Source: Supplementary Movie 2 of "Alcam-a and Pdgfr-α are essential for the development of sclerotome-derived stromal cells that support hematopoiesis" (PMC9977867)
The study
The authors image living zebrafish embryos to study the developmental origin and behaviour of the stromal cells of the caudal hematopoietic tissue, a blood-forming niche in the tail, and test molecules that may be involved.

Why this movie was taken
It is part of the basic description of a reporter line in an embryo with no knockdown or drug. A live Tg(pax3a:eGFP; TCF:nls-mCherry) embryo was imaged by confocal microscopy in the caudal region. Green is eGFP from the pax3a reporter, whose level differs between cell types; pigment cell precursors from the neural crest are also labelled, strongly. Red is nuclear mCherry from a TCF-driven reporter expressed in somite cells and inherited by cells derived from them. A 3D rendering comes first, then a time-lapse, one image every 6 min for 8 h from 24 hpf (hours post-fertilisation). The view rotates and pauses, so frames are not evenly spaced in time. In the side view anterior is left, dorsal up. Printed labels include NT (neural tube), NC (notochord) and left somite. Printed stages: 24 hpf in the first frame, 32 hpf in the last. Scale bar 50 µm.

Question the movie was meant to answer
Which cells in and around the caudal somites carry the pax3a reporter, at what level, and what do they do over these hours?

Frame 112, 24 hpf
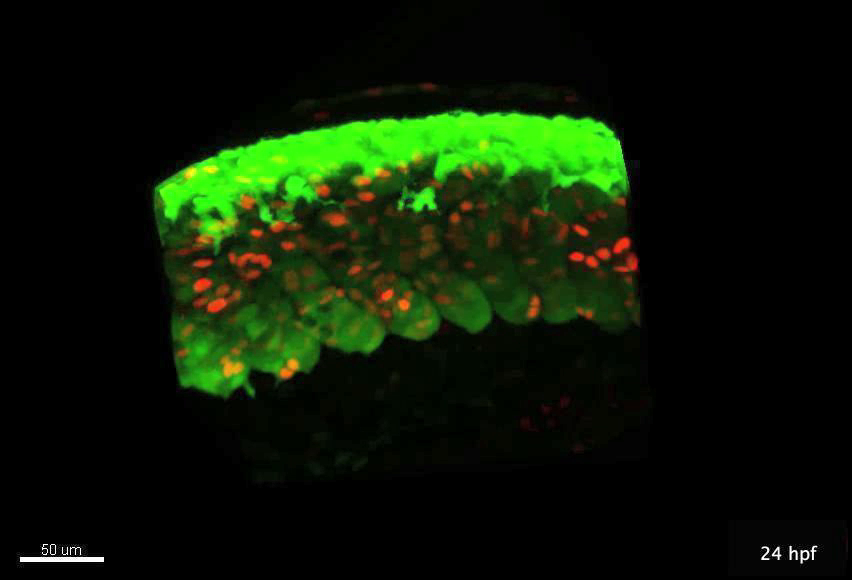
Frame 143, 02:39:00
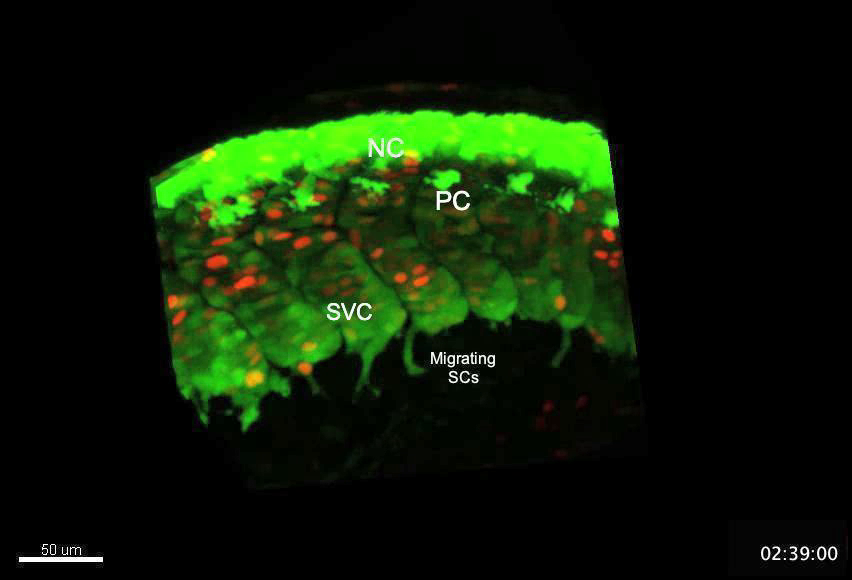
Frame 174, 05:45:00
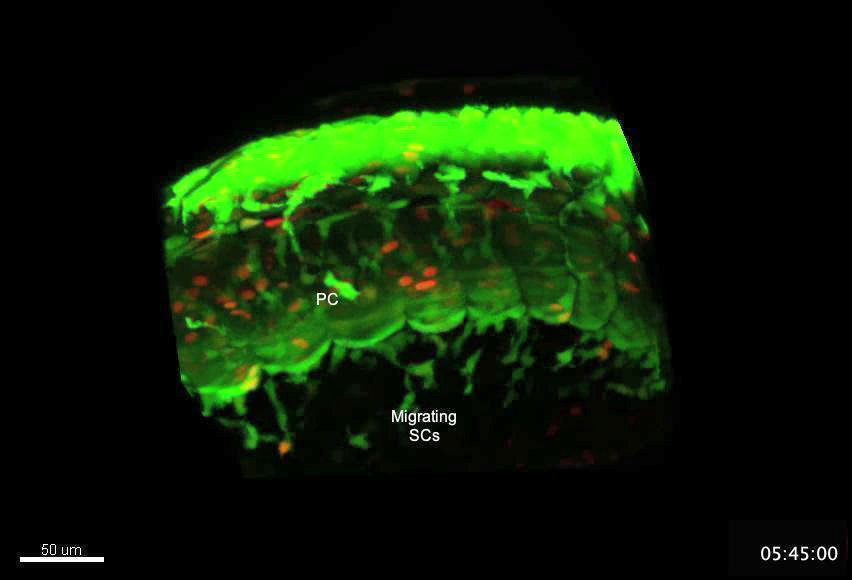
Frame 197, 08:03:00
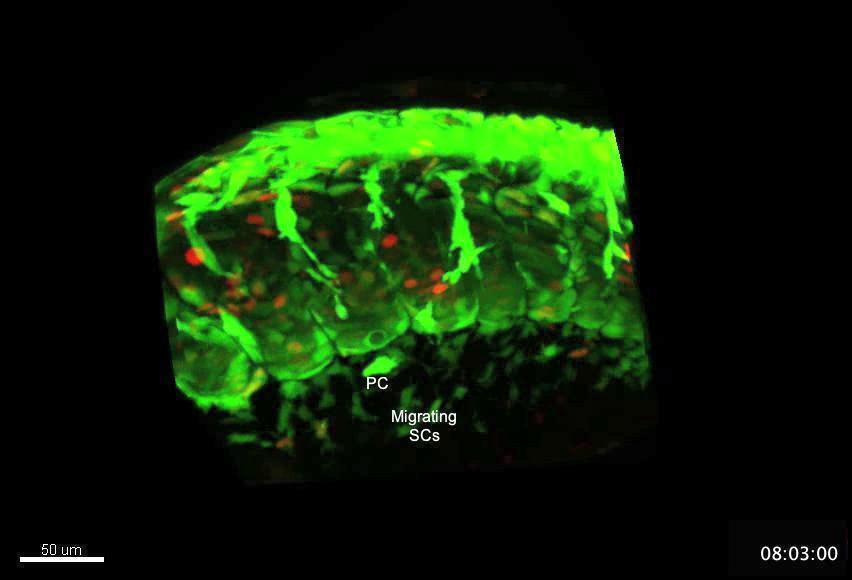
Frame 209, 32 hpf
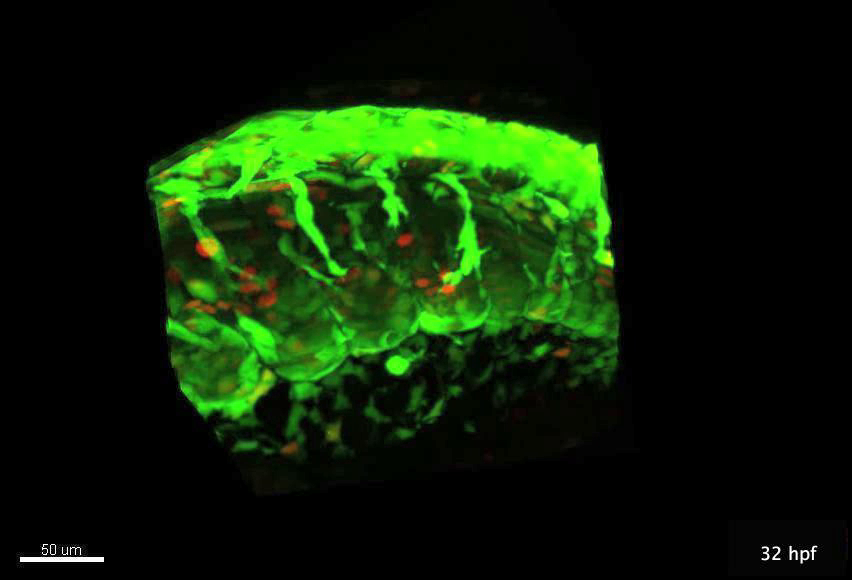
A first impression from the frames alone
Crest cells wait in a row for hours, then several segments descend almost together. Seen: from 00:09 to about 05:45 most strongly labelled cells stay in a row just below the neural tube, changing shape but making little ventral progress. Between 06:21 and 07:45 long streams appear over the notochord in several segments; the second somite starts slightly earlier and one mid-somite cell is already far ventral by 05:39. Established: somites and trunk crest migration mature from anterior to posterior, so a staggered release would be expected. Inference: a shared permissive event, such as a change in muscle, matrix or vessels, may release cells held at a checkpoint, rather than each somite's age alone. A shift of imaged depth after about 04:00 could instead have exposed streams already present, which makes the timing uncertain.

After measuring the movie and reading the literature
Crest clusters pause, then descend without segment order
In one fish embryo's tail, six of six clusters of bright crest-derived cells, one per segment, stay at the lower edge of the spinal cord for about five to seven hours and then send cells downwards over about two hours in no clear head-to-tail order; the waiting place is already known, and what releases the cells is untested.

The first reader saw bright crest-derived cells wait in a row beneath the neural tube and then descend in several segments almost together. The tests that would give a cause cannot be run here: the movie is one rendered view of one embryo, with no division marker. What follows concerns six segments only.

The wait is real in six of six. There is one cluster per segment, holding its place at 39-49 um below the dorsal edge, between the lower edge of the tube and the notochord. Three clusters were there at the start, and the others filled over about two hours. Waits are about 5 to over 7 hours.

The descent is real too, but 'almost together' is too strong. Six of six tips crossed the line between 5:57 and 8:03, a 126-minute range, in the order 2, 5, 4, 1, 6, 3. At a stricter threshold only four of six cross, and the tips of segments 2 and 5 pull back after a first cell passes. Five steps of 30 minutes would span 150 minutes. No segment order is detected, but the slope interval, -31 to +36 minutes per segment, still includes a normal wave. One cell was far ventral by 4:57, and an earlier process in segment 1 withdrew.

A depth shift happened at about 3:33-4:57. After it most clusters still sat above a visible notochord plane, and in segments 2, 4 and 5 the tips then extended frame by frame. It may explain the sudden ventral cell, and brightening in place is not excluded in segment 3.

The paper calls these cells pigment precursors moving over the medial side of the somites, and Supplementary Fig. 3E shows another embryo's row to 26 hpf. The parts I read report no wait, release time or order. Figures 5-7 were not opened. The 38-hpf movie shows only finished columns.

The waiting place is known: streams form there, most trunk leaders divide there, and leaders stall before dividing. But all six waits exceed the usual stall of 96 minutes and match only its three rare cases, so division alone fits poorly. I read this as the known hold seen in the tail, each chain leaving on its own clock, at about 55%. A shared signal or a noisy wave remains open. Several embryos, raw stacks and a nuclear crest marker would decide.

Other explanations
1. Shared permissive event (first reader), about 20%. For: s5 leaves before s1, s3 and s4; all wait long, then leave inside 126 min. Against: that spread is not synchrony and nothing marks such an event. Six onsets in one embryo cannot separate scatter around one signal from independent clocks.
2. Anterior-to-posterior wave with noise, about 15%. For: slope CI reaches +36 min per segment, so includes 30; published trunk initiation is such a wave. Against: rho 0.14; a simulated 30-min wave gives so low a slope in 0.75% of draws at 48-min scatter, 5.4% at 72 min. Not refuted.
3. Depth shift exposing streams already there, about 5% for the main streams. For: the shift is real and exposes dim columns; it may explain the sudden ventral cell. Against: clusters sit still after it and tips of s2, s4 and s5 are seen to extend; the 24-hpf cut face includes the notochord side and shows no such streams.
4. GFP rising in cells already in place, about 5%. Against for s2, s4 and s5: extension from the cluster. Not excluded for s3, whose dim column brightens before the tip crosses; s1 and s6 were not tested frame by frame.

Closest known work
Nearest: PMC9129880 (opened, passages): trunk leaders divide mostly at the tube/notochord boundary and cells accumulate there when Notch is blocked. Same place; trunk, another reporter, no comparison of exit between segments.
PMC4893160 (opened, passages): chains with one leader; leaders stall before division, three for 285-435 min. Same kind of hold; ours are all long.
PMC9214262 (opened, passages): trunk leaders initiate in an antero-posterior wave and take 10-12 h to reach target. It gives initiation, not exit from a hold.
PMC3548841 (opened, passages): sheet becomes segmental streams at the same interface, needing Lh3 in adaxial cells. Same checkpoint; I found no wait measured in normal tail segments.
Left as new: only that exit in six tail segments of one embryo shows no detectable segment order. PMC9988989, PMC6392274 and PMC8367380 seen as search abstracts only.

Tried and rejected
Strict synchrony: rejected, range 126 min. Anterior-to-posterior assembly followed by unordered exit: not kept, because three of six arrivals are undated and s3 fills after s4. Depth shift as cause of the main streams: judged unlikely. Spliced or repeated frames: frame differences stay non-zero without jumps, f113-205. Saturation: saturated fraction 0.063-0.072 over f144-197; onsets of s2, s3, s4 and s6 hold at thresholds 165 and 190, s1 and s5 do not. Bright streams following earlier dim columns: profile correlation peaks at 0.35-0.39 at a shifted position, not claimed.

